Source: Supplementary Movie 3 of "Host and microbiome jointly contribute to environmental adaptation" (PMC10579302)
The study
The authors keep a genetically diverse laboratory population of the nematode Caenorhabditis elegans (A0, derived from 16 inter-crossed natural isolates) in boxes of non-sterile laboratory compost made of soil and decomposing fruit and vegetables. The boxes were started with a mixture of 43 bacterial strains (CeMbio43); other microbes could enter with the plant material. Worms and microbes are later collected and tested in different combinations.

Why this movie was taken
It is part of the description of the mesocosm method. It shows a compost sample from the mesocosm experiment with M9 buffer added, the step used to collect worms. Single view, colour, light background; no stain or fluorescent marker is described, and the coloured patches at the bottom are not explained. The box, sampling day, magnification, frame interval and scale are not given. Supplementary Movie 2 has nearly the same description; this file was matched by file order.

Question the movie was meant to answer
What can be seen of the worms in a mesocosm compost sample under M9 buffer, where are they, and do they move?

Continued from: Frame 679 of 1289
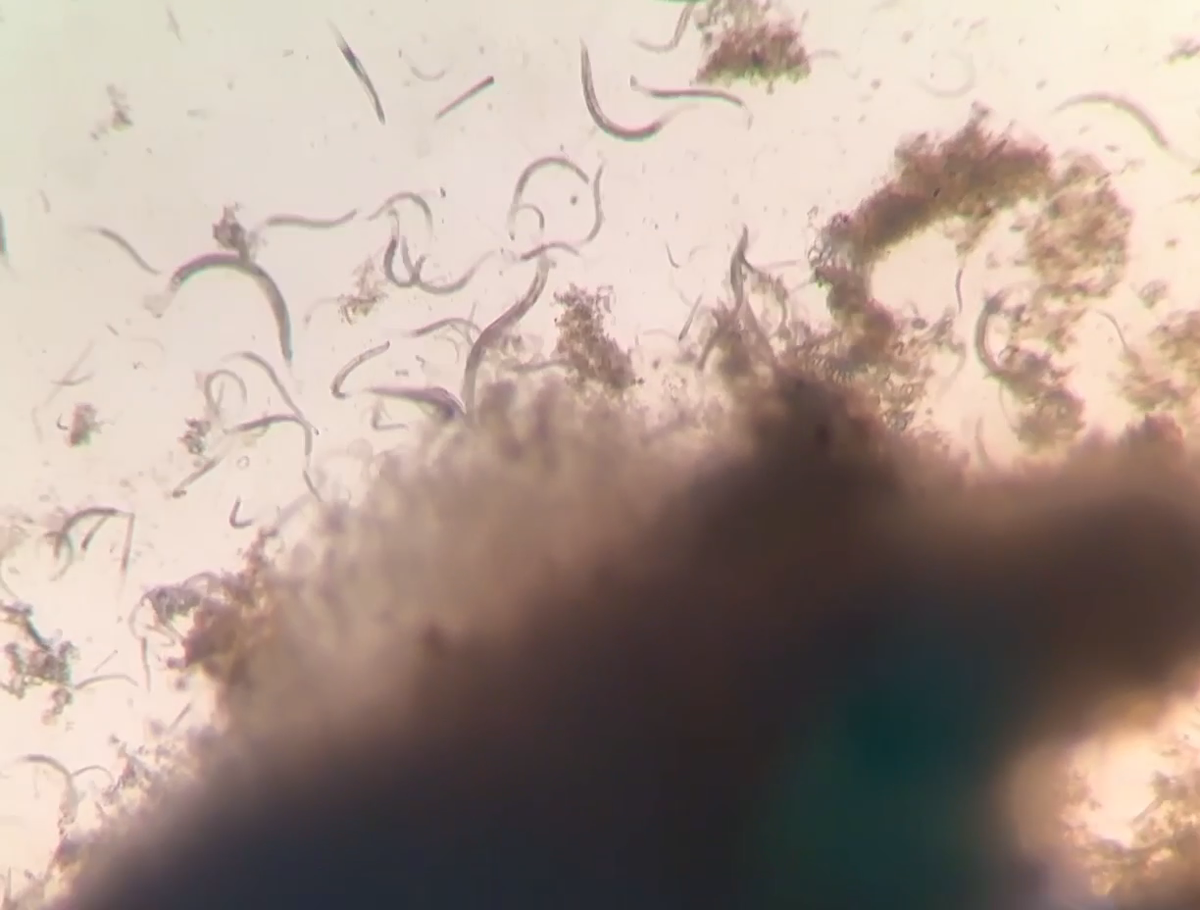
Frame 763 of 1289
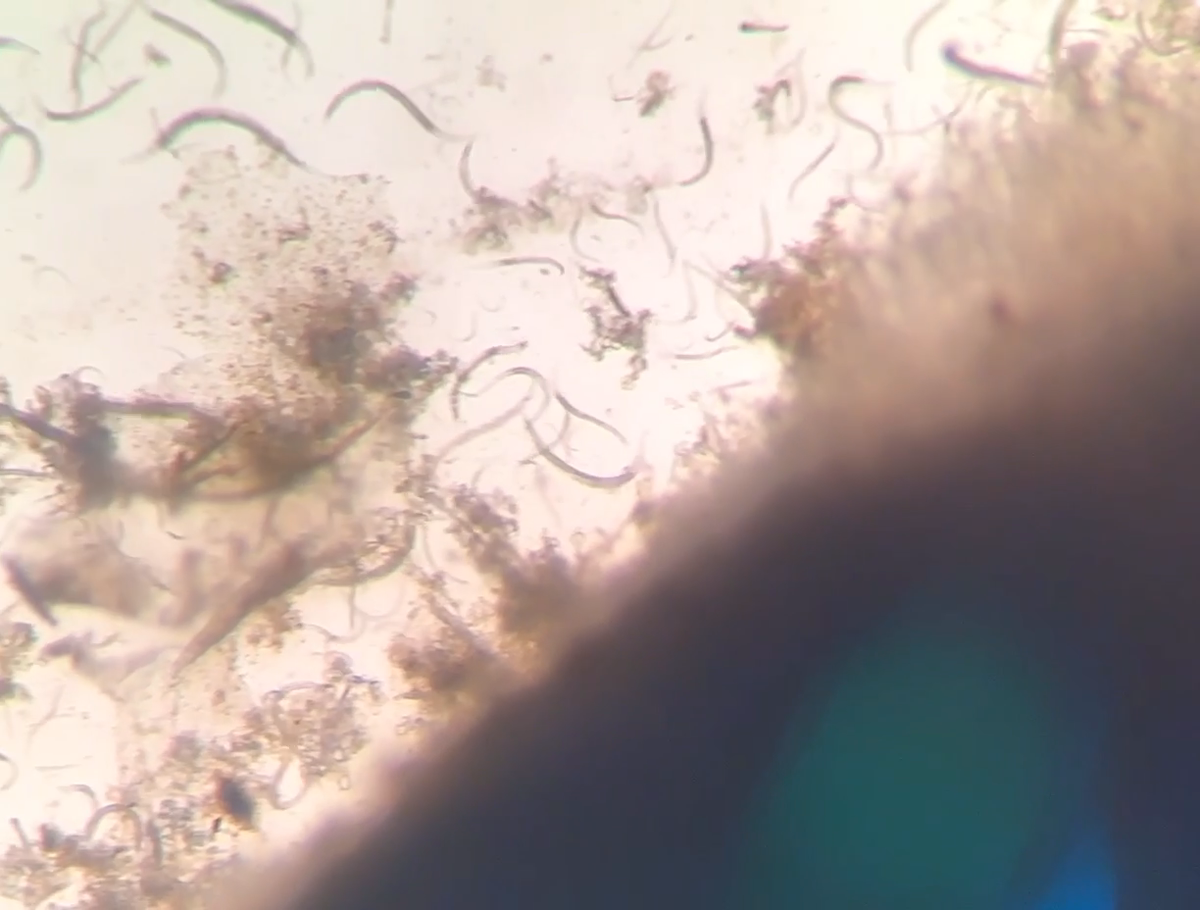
Active worms also line the next stretch of compost, which comes into view as the sample slides past; the crowding is therefore not confined to the first outcrop. Worms lie close to debris and to fibrous strands, probably decaying plant tissue. In C. elegans, bacteria on such material are food, so this fits a population living where microbes grow, although shared settling under buffer could look similar.

Two large worms beside the newly seen granular debris flip almost together from a U to an arch over only a few frames. A half-beat this brief matches the earlier return stroke, and their agreement could be chance or coupling through the fluid. Nearer the compost, several worms bend across one another without entwining.

The worm still rooted at the edge shows a dark, blunt free end, probably bent toward or away from the viewer. The coloured patches stay put as compost passes, so they are optical, not microbial pigment.

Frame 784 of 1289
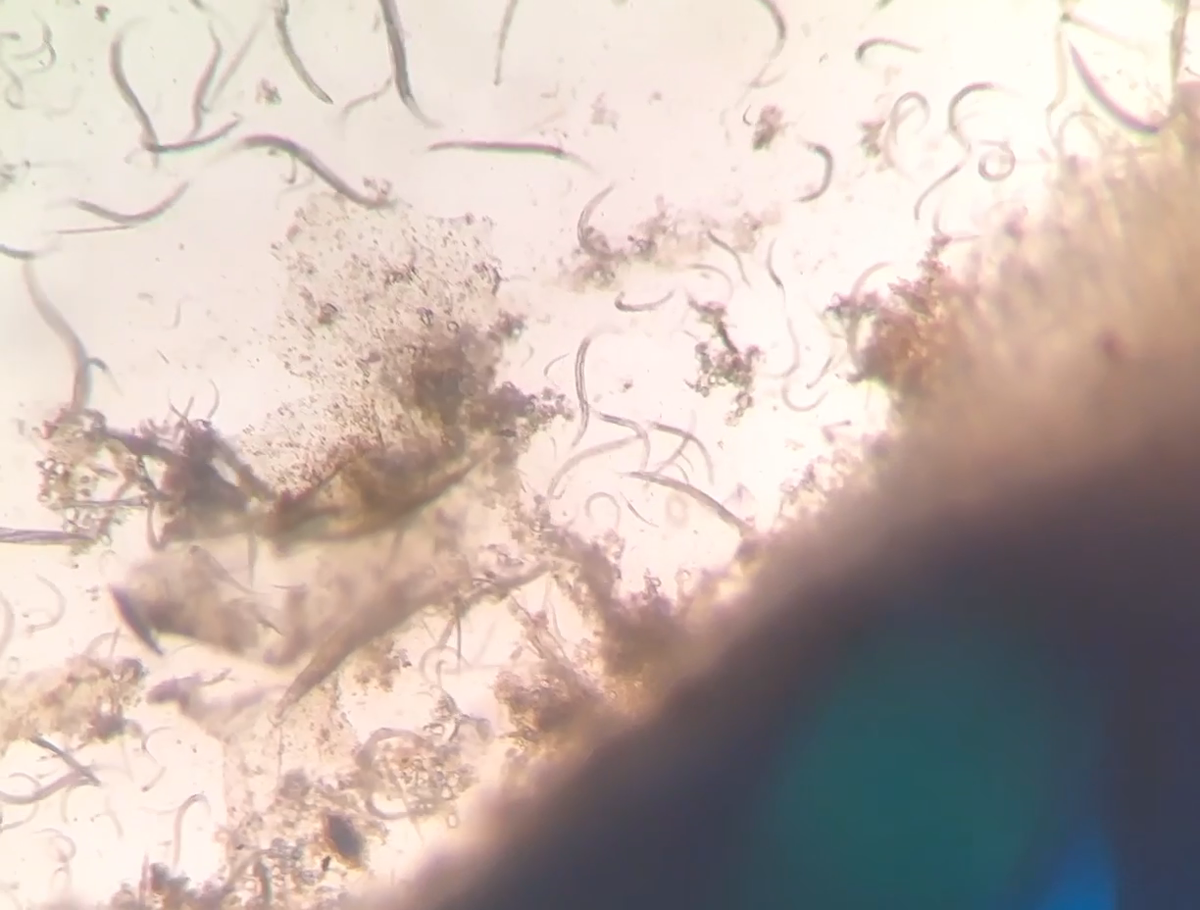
Worms inside the debris are beating too, not just those in open buffer. Beside the knot of dark debris, what looked like a straight fibre bends into a high arch within a few frames and then straightens. Only muscle is likely to do that, so at least one of the strands I took for plant tissue is probably a large worm. Loose bodies there are disturbed as it bends, so worms may stir compost particles and their microbes.

The two large worms beside the granular debris go from arch to U and then begin to unbend. Counting from their previous U, each needs about 24 to 27 frames for a full beat. At an assumed 30 frames per second that is a little over one beat per second, plausible for C. elegans thrashing. One reverses slightly before the other, so their agreement is not strict.

Another large worm flips from U to arch with one end at the compost edge. The blunt-ended worm opens into a long curve, supporting foreshortening.

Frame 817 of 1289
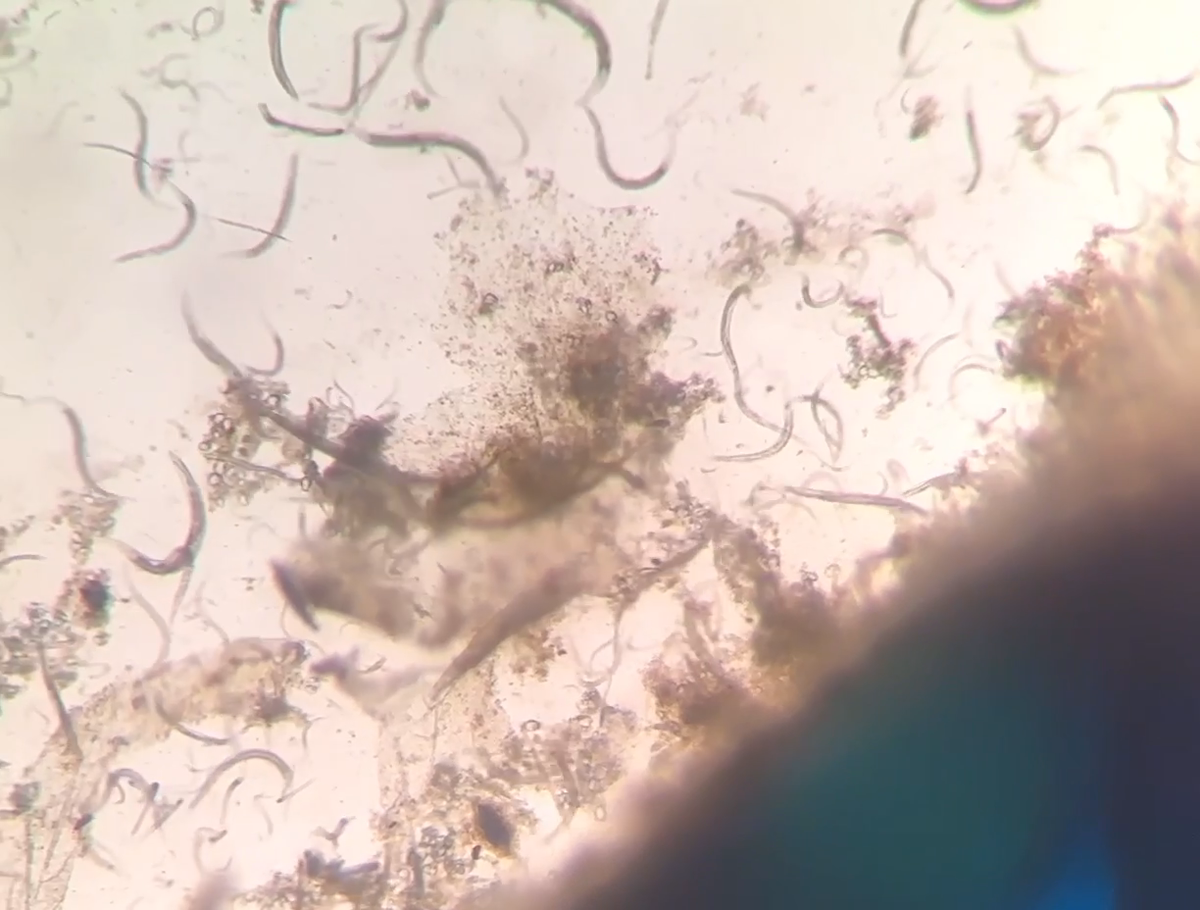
More large worms are working inside the debris. Among the compost outgrowths, a strand I would have taken for plant tissue curves deeply one way, straightens, then arches the opposite way, a reversal that needs active muscle. One end stays at the outgrowth while the other swings out past the particles, so its strokes bring little net travel and probably disturb microbe-bearing debris. Between the dark knot and the granular clump, another strand rises into an arch, holds it for about 12 frames, flattens and finally sags the other way. It may be the rest of the worm already seen in the knot or a further animal.

In open buffer, one large worm goes from arch through a shallow S to U in roughly 15 frames. A full beat may therefore take nearly 30 frames, slightly longer than before; rate probably varies between animals or beats. A smaller ring opens into a hook, as expected of one looped worm.

Two needle-thin bodies stay straight while neighbours bend, so they are more likely fibres or inactive worms.

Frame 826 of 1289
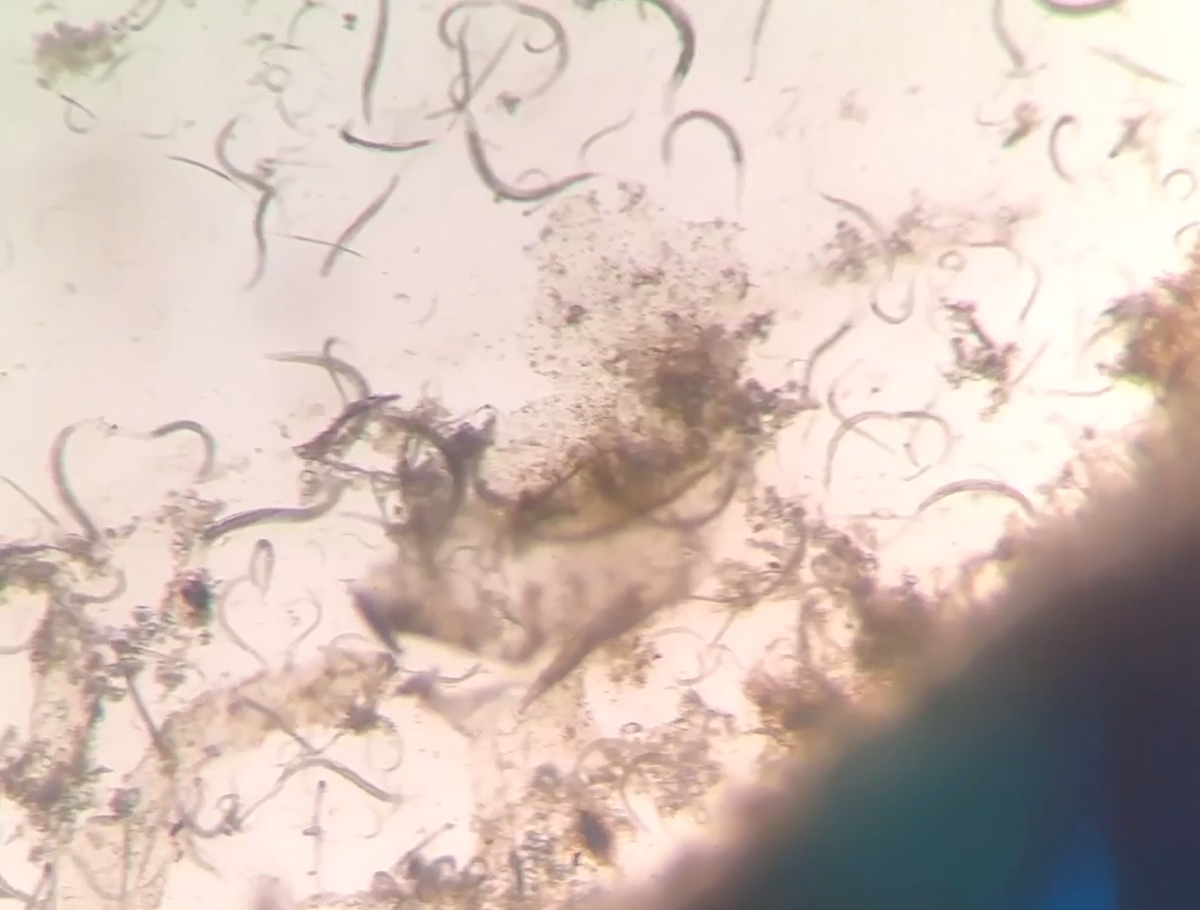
The neighbouring swimmers run their own motor rhythms. Just above the granular debris, one large worm flips from a U to an arch while the large worm beside it goes from a shallow arch to a U. Opposite strokes so close together argue against the fluid locking all worms into one phase, so the earlier agreement between two others was more likely chance or local. From its previous arch to this one, the first worm has needed about 27 frames for a full cycle, in line with the earlier estimates.

The debris-held worms keep beating too. The strand in the dark knot arches again after sagging, and the worm between the compost outgrowths bows deeply with its ends still among particles. Under the granular clump, a dark strand swings down into a deep U, so it is probably another embedded worm. Such repeated flexing may loosen microbe-bearing particles, though no particle release is clear here.

The two needle-thin bodies only drift with the sample, still straight.

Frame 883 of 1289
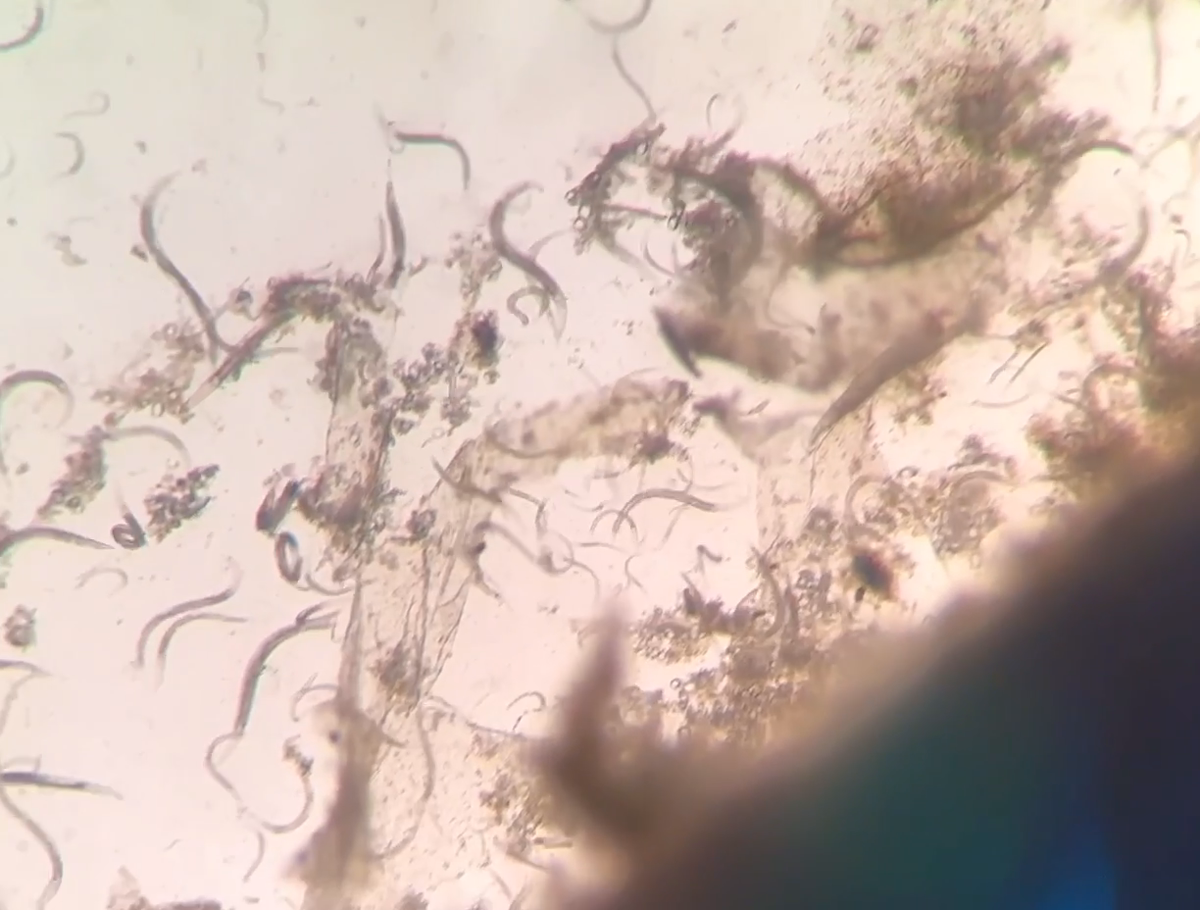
The swimming population extends into small pools between pieces of compost, where slender worms, probably larvae, bend alongside a few larger ones. One such pool comes into view as the sample slides, walled by pale, stiff strips whose lengthwise lines look like plant cell walls. The largest worm inside goes from an arch to a deep U, flattens and arches again with little net travel. Such pools could keep larvae close to bacteria on rotting tissue, though buffer may simply have carried them there.

Not every bend is a regular beat. Next to the dark particle, a large worm arches, closes into a loop, looks looped for roughly 20 frames and then opens into an S. That exceeds the half-beats of its neighbours, so it may be a deep turn; in C. elegans, deep ventral bends reorient the animal. A slimmer worm lies across it the whole time, so contact may contribute, and rolling could look similar.

The strand under the granular clump straightens and its end arches out beyond the debris, strengthening its identification as an embedded worm.

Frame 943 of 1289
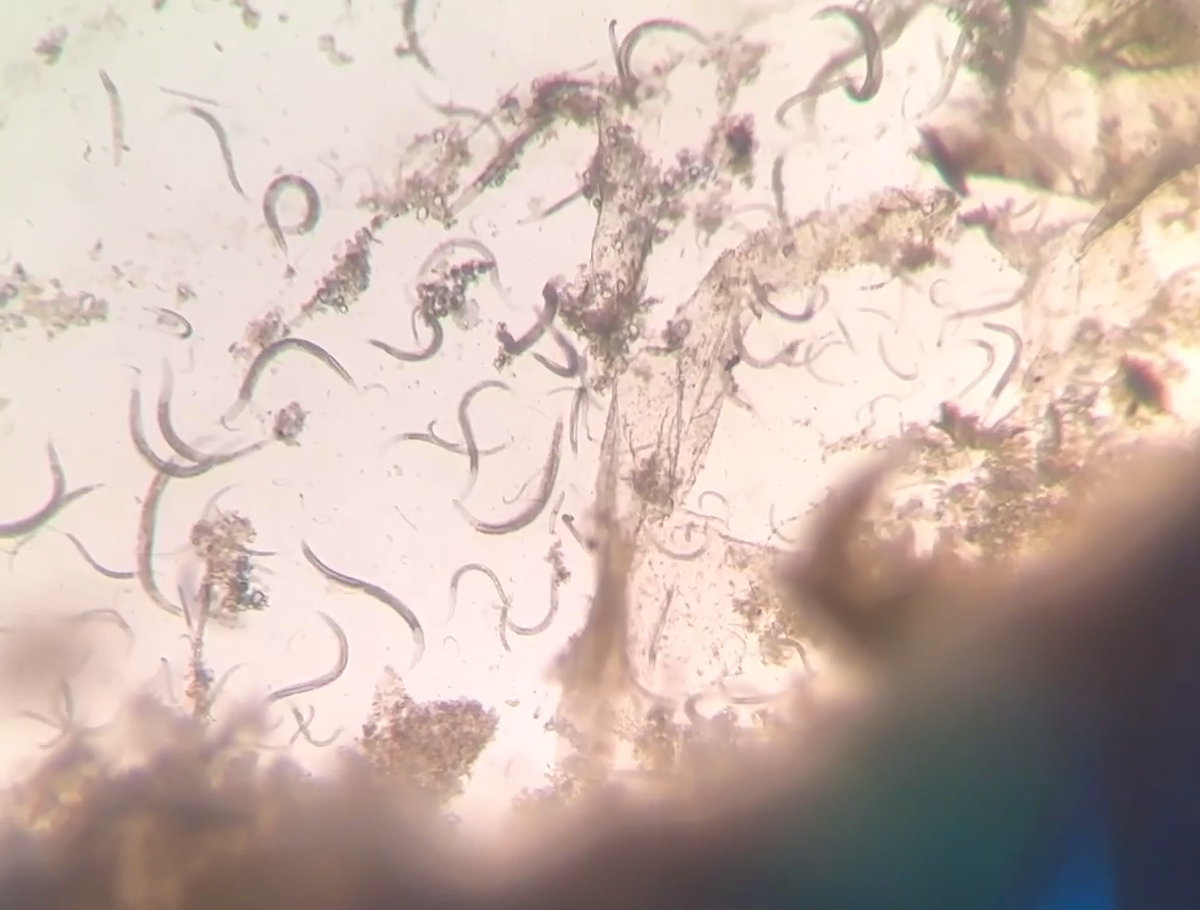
One worm is working its way out of the compost here. The body standing in the granular particles at the pool's edge reaches farther out, meets the pool's largest worm, and ends with most of its length curved in open buffer and its lower end still near the particles. Debris can thus be a temporary shelter rather than a trap, although the added buffer may be what draws or frees it. The pool's largest worm goes from arch to ring, back to an arch and then nearly straight, still active between the plant strips.

In the open buffer beyond the debris chain, a large worm closes from an arch into a loop and stays looped for at least 30 frames while neighbours change shape. That outlasts a normal half-beat, strengthening the case for sustained coiling over a brief swimming bend. A worm nearer the compost hooks over and opens into an S within about ten frames, so hooks differ in duration. Such coils may be turns in which one side's body-wall muscle stays contracted, but the cause is unseen.

More compost slides into view, with large worms crossing nearby.

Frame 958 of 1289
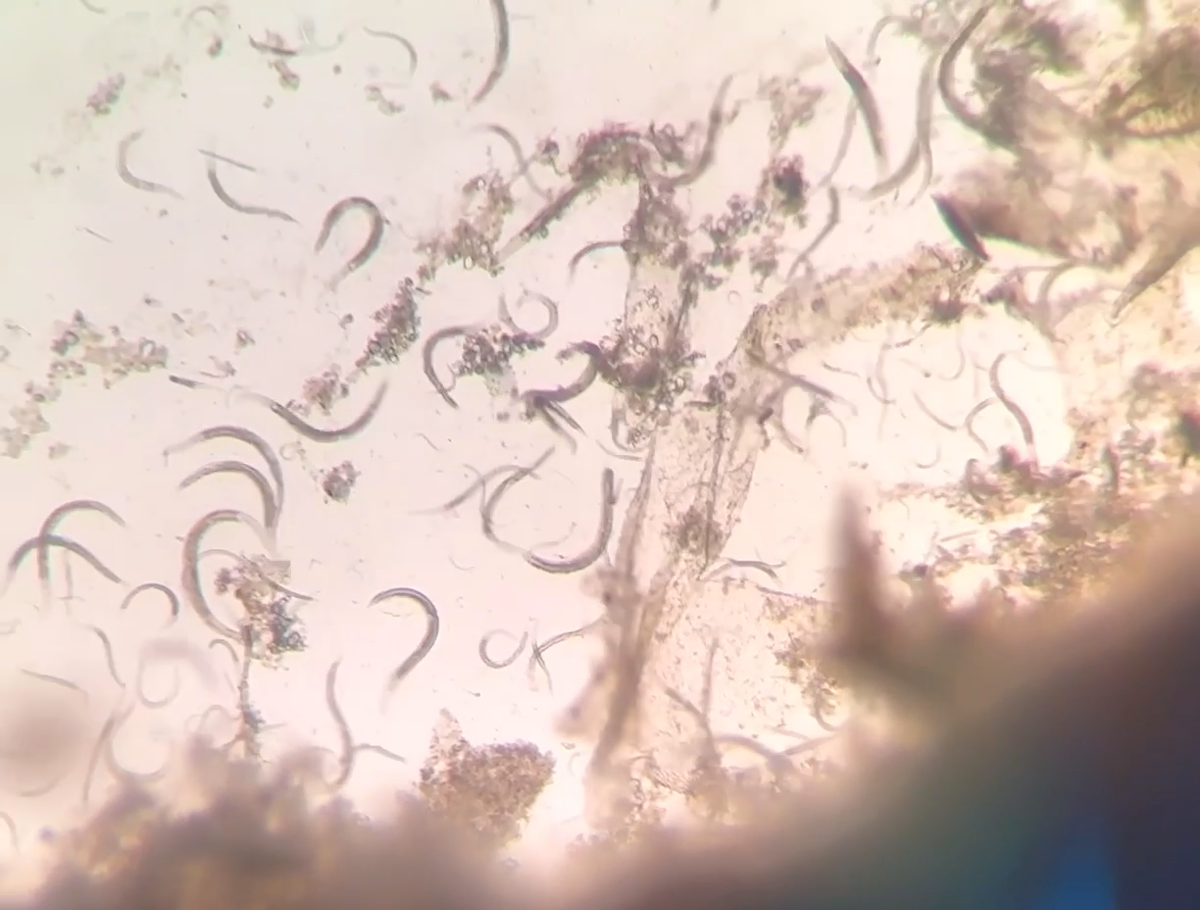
The tightly coiled worm beside the debris chain now uncoils, so the sustained loop was a pause in its beating and not a fixed, dead posture. It stays nearly closed for several frames, then opens into an arch, as expected if the contracted side relaxes at the end of a turn, though rolling remains possible.

Near the small debris tuft, two large worms lying close together swing from nested U-shapes to nested arches, and a third, held at the tuft, bows deeper. My earlier doubt about coupling may therefore not apply to worms in contact: in other work, crowded C. elegans swimmers fall into step because their bodies obstruct each other. A single shared stroke could still be chance.

In the pool, the larger worm at the debris unhooks its free end while the bend moves toward its base, forming an S. The wave thus runs from free end to anchor, probably head to tail. Its slimmer neighbour also reshapes but stays beside the debris.

